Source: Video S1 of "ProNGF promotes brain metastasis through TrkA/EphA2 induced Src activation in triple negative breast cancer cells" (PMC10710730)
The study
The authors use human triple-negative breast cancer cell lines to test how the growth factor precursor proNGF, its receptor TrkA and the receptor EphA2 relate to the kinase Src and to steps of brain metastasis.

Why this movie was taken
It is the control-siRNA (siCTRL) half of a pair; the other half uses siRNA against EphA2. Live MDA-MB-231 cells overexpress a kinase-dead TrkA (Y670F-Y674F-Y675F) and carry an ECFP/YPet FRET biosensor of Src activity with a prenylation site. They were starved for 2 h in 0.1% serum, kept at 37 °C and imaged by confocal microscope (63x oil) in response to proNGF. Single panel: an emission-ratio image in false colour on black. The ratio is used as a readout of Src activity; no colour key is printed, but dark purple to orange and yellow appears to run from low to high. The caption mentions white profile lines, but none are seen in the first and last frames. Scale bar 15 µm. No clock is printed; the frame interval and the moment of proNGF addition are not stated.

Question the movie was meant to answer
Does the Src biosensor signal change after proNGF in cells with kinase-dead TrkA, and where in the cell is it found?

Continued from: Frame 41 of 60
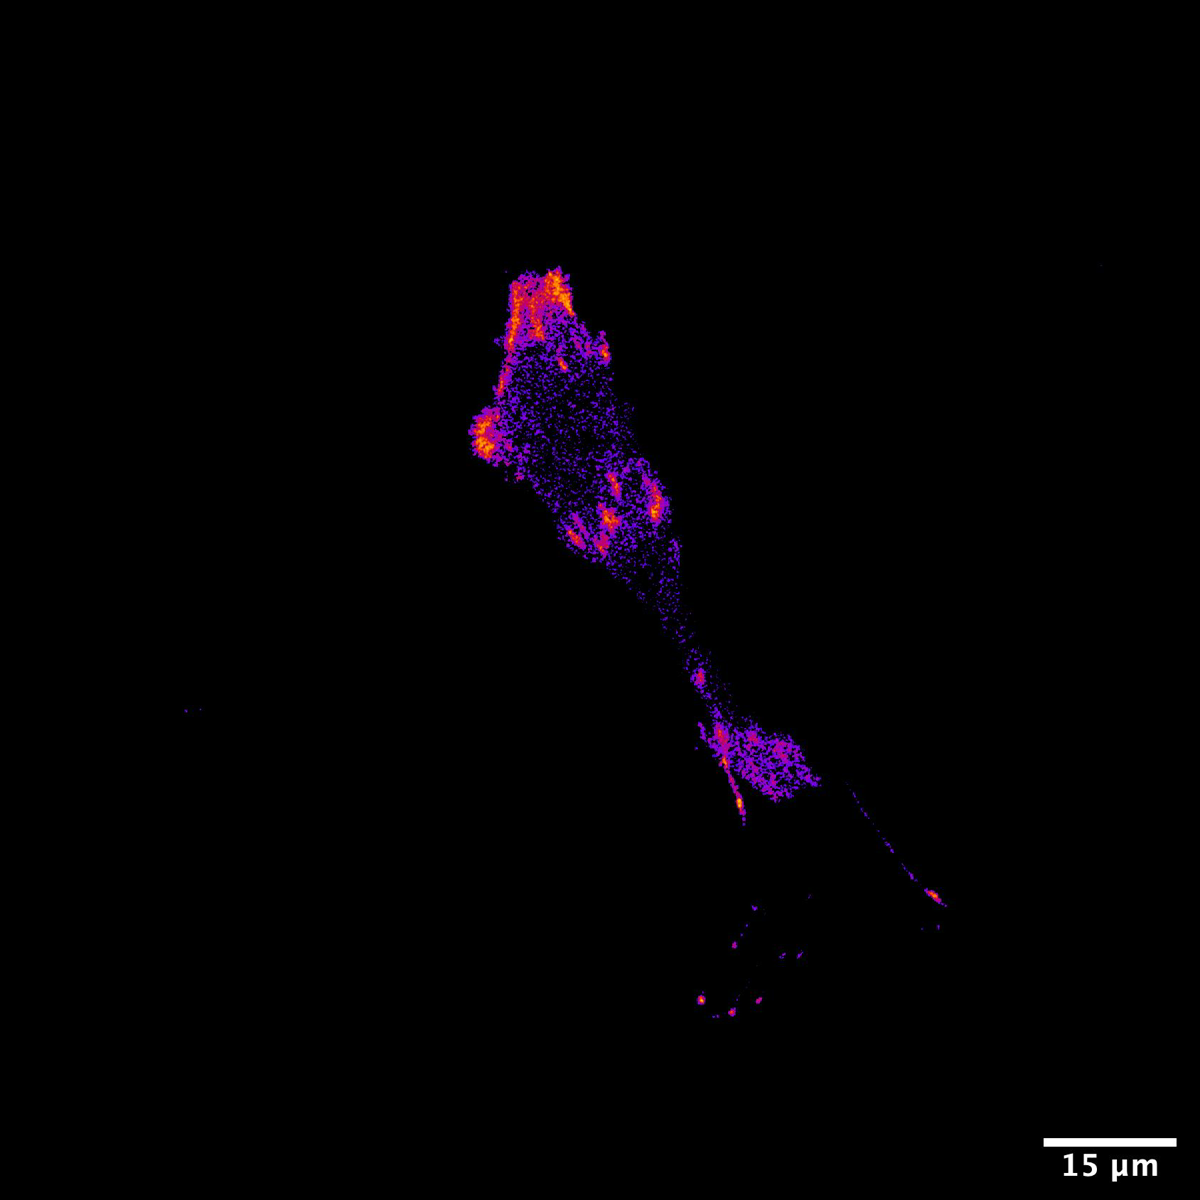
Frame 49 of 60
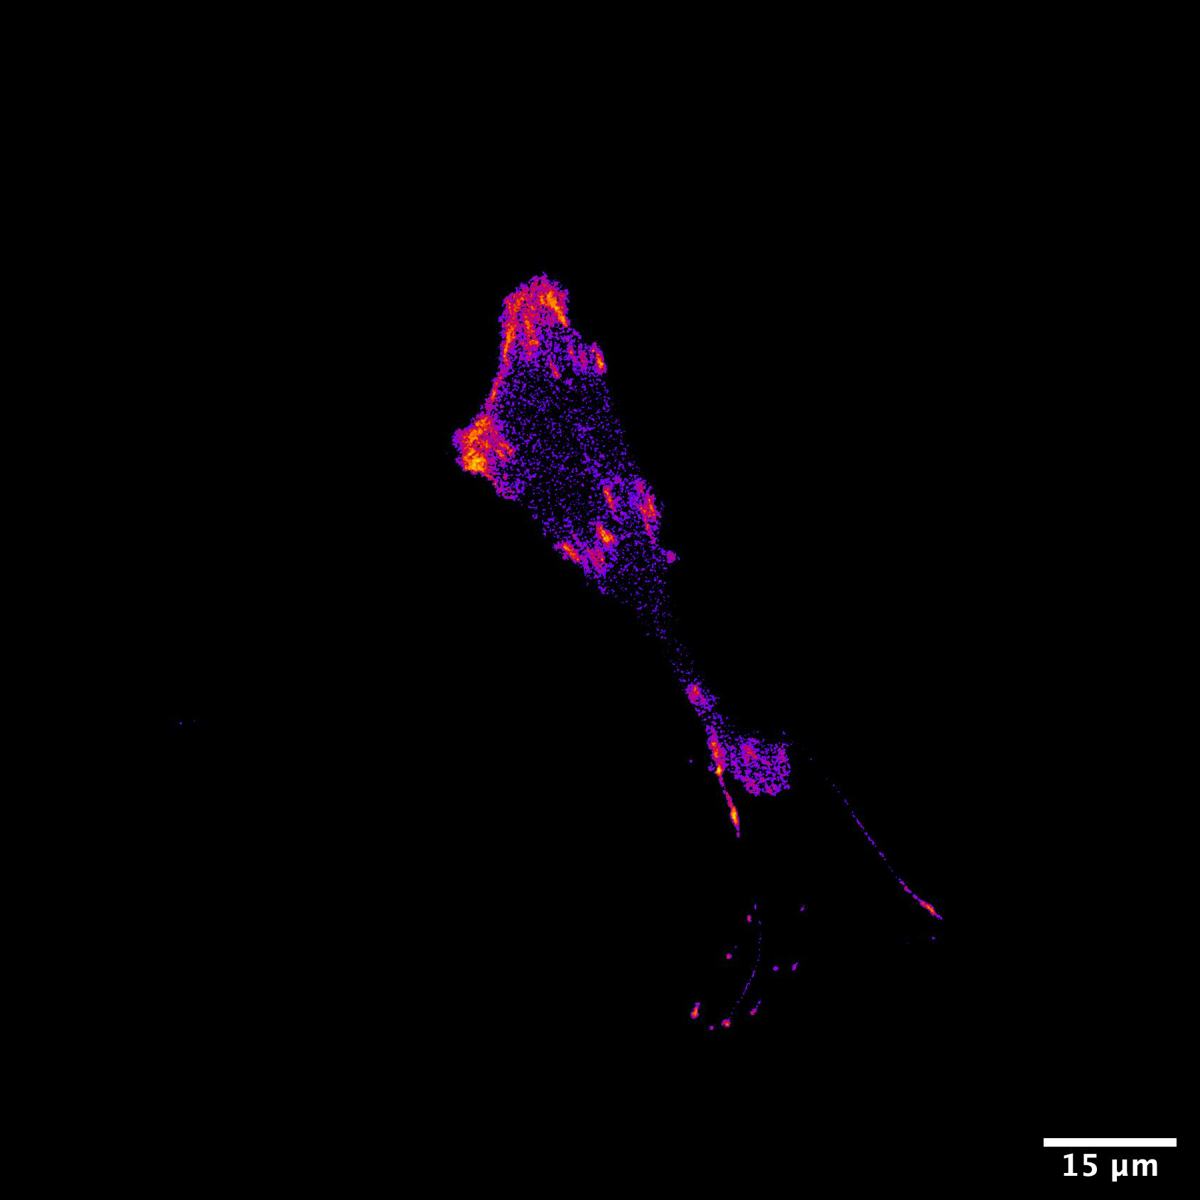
The cell's left lobe now gains ground and holds it, unlike its earlier failed push. Relative to the detached spots, its edge advances about 1.3 µm by frame 49. Its high Src sensor area widens inward as well, staying high in frame 45 when the body dims. Src is probably working in new adhesions or ruffles there, though membrane settling into focus could contribute. The tip rounds and gains under 1 µm. Thin spikes, perhaps filopodia, show at the tip in frame 46 and are gone by frame 48.

The rear body's right margin withdraws about 2.5 µm, mostly between frames 42 and 44, then stalls. Such a quick step suggests contact release under tension, while the left anchor stays fixed. A curved thread joining rear spots, clearest in frames 48–49, supports their being retraction-fibre remnants.

Base patches stay nearly in place, so signalling still changes by site, with no cell-wide step attributable to proNGF.

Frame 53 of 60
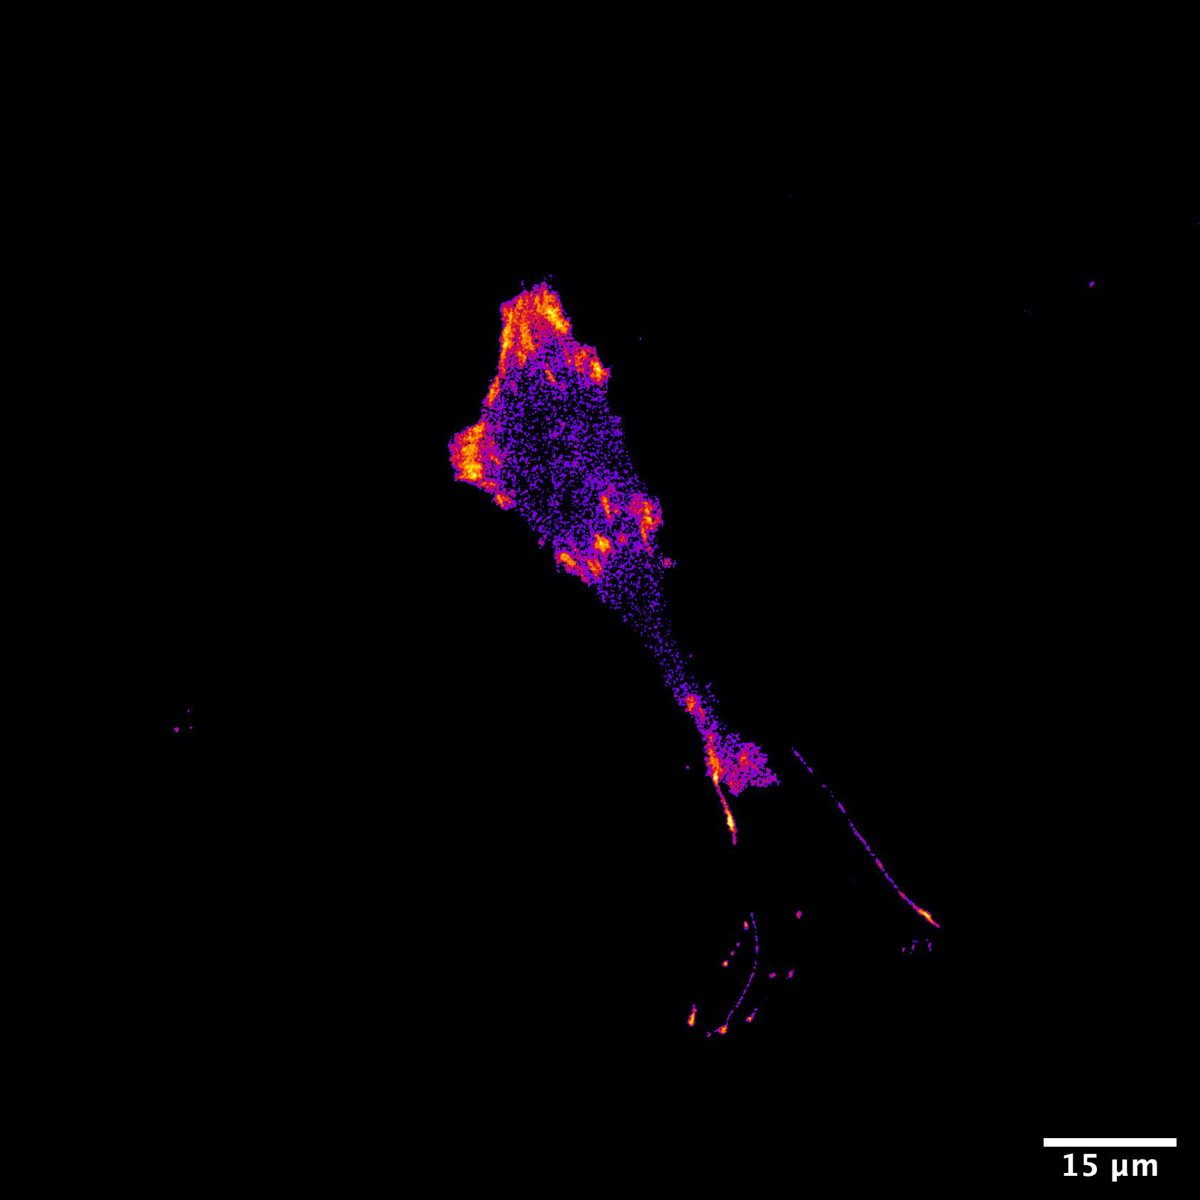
The cell empties membrane from its rear again while its front holds position, so retraction and advance are uncoupled here. The rear body's upper right corner meets its retraction fibre in frame 50, then withdraws about 3 µm by frame 53. The fibre stays in place, its visible end near the old corner. The gap may be a real break or membrane too thin or out of focus to register; since the fibre does not visibly recoil, it is probably still substrate-bound. The stall I noted on that margin was therefore brief, and the left anchor still holds.

Relative to the detached spots, the tip and left lobe gain almost nothing. The lobe keeps high Src sensor ratios along its edge; its inner extension widens in frames 50–51, then shrinks back to about its frame 49 extent. A small high patch forms just behind the lobe, perhaps a new contact.

Frame 53 brightens generally, including fibre and remnants, which suggests focus or gain rather than a proNGF response.

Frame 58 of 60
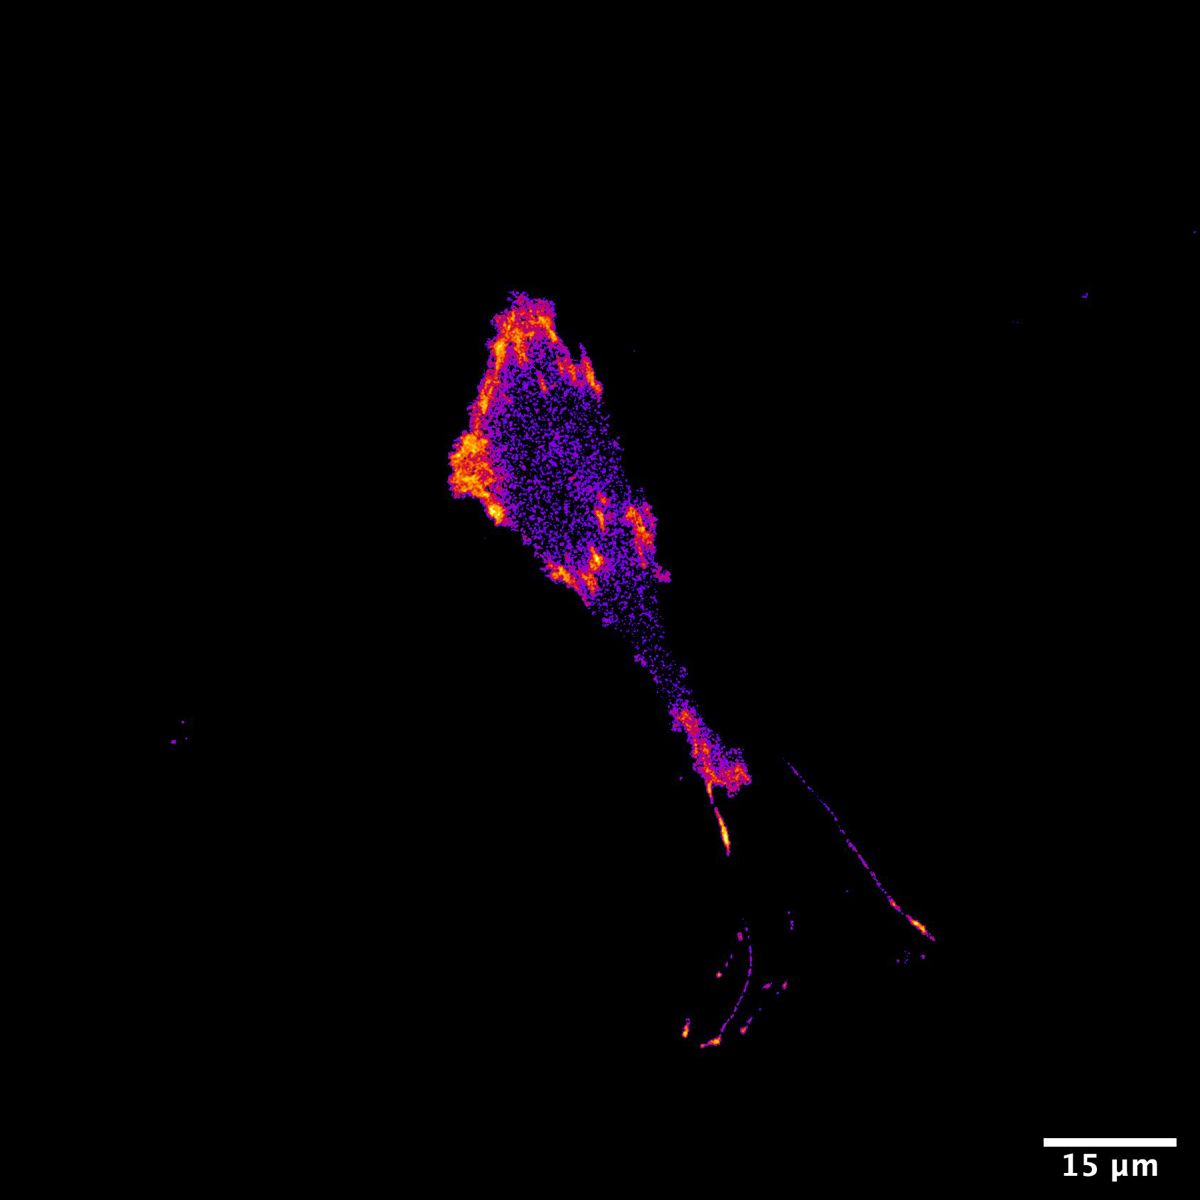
The cell keeps drawing in its rear while Src sensor signal consolidates along its left flank. Relative to the detached spots, the rear body's right corner withdraws about 2.5 µm, gradually rather than in one step. The nearby retraction fibre's end does not follow or recoil, so the gap widens, which supports the fibre being held by the substrate. The left anchor is fixed too, and the remaining tail narrows around it. Higher ratios in the tail by frame 58 may reflect contact signalling or membrane gathering as it shrinks.

The left lobe makes no outward gain, but its high-ratio area fills inward again from frame 56. The small patch behind it strengthens in place and joins the lobe, as a maturing adhesion might. A high band now nearly links the lobe to the tip, which does not advance. Src signalling thus appears to be strengthening where the cell holds its edge, though frame 58's general brightening exaggerates this and shows no distinct proNGF step.

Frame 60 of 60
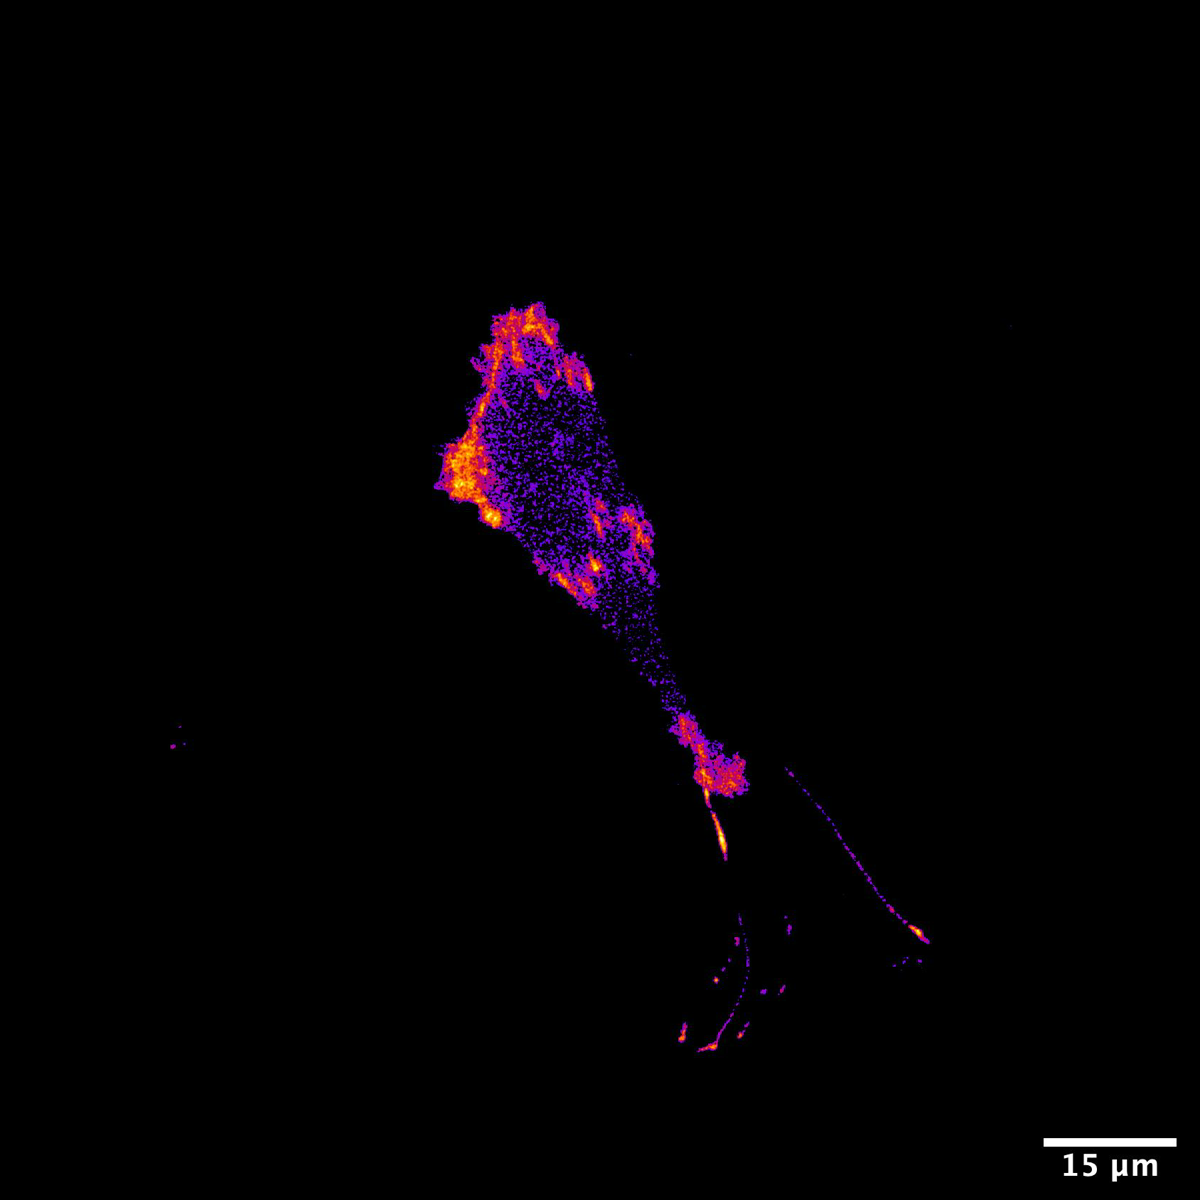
The cell ends the movie by pushing out again along its left flank while its rear pauses. Relative to the detached spots, the lobe's edge advances about 1.3 µm over both steps and becomes pointed; it keeps high Src sensor ratios, and the patch behind it stays fixed, as an adhesion might. Just below the tip, a small flap reaches about 1.5–2 µm beyond the high band by frame 60. Its ratios are lower than the band's, though above those of the front's interior. Src activity there may follow protrusion once contacts form, although thin, dim new membrane could also read low. The tip itself draws back by up to 1 µm in the last step.

The rear corner, left anchor and fibre end hold place, so the earlier withdrawal has stalled.

Over the movie, Src sensor signal builds mainly at the front, flank and adhesion-like patches. The front's interior stays lowest, although its low signal has also become denser. This suggests local signalling in a cell with kinase-dead TrkA, but one cell with an unknown addition time cannot assign it to proNGF or EphA2.

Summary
The membrane-anchored sensor reports the balance between Src, which phosphorylates it, and phosphatases, which reverse this. The starved cell starts mostly low (frame 2). Front signal stays flat through frame 6, climbs from frame 7 and, by frame 18, a filled front carries high ratios at its tip, at a flank lobe and in elongated patches that resemble adhesions. These sites strengthen and flicker through frames 41–60. The front's interior stays lowest, although its low signal becomes about three times denser between frames 18 and 60.

Against the detached spots, the tip gains only about 1 µm and the lobe 2–3 µm between frames 18 and 60. The rear meanwhile shrinks from about 28 to 6 µm wide, baring retraction fibres, while its anchor keeps nearly the same substrate position. The cell thus contracts toward a front it holds better than it extends, probably by actomyosin tension. The final rear seems too small for a nucleus, and the dark centre seen there at first fills with signal, so it is probably a trailing contact region.

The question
The movie answers this partly. The Src sensor signal does rise in this cell: compare frame 2 with frames 18, 41, 53 and 60. It is highest at the front tip, flank lobe, adhesion-like patches and rear anchor, and low across the front's interior.

Whether proNGF causes the rise is not answered. Addition time is unknown, no shared step marks a response, and no untreated cell is shown. Detached remnants also rise between frames 18 and 53, so focus, bleaching or gain may contribute to the later increase. The early rise at the front is more convincing because the remnants do not brighten with it.

In the paired EphA2-siRNA movie, a differently shaped cell keeps low, patchy signal along its edges and shows no comparable build-up. At matched pixel size, the area carrying signal roughly triples here and does not grow there. This fits a need for EphA2, but it is one cell per condition, and shared display scaling and matched addition times are not stated.

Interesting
1. Elongated high-ratio patches persist near the base of the front from frame 18 to frame 60. They creep about 2.5 µm toward the rear against the detached spots while the rear anchor stays put. They may be slowly sliding focal adhesions with sustained Src signalling, or membrane folds. Confidence is moderate for the creep, lower for their identity. Test with a paxillin marker, a phosphorylation-dead sensor and a Src inhibitor.

2. High ratios persist at retraction-fibre ends and in remnants apparently detached from the cell (frames 41–60). Src signalling might outlast connection to the cell, or dim, thin membrane might give unreliable ratios. Confidence in local signalling is low. Test with separate donor and acceptor images, lifetime-based FRET and the dead sensor.

3. High ratios build at the tip while it barely advances, and the new flap beside it in frame 60 reads lower than the band behind it. Src might support edge holding or adhesion maturation more than initial protrusion. In other MDA-MB-231 cells, Src activation and adhesion assembly were nearly concurrent (PMC4935953). Confidence is low to moderate, from one cell. Test by correlating edge speed, adhesion age and sensor ratio in many cells, then acutely inhibiting Src.

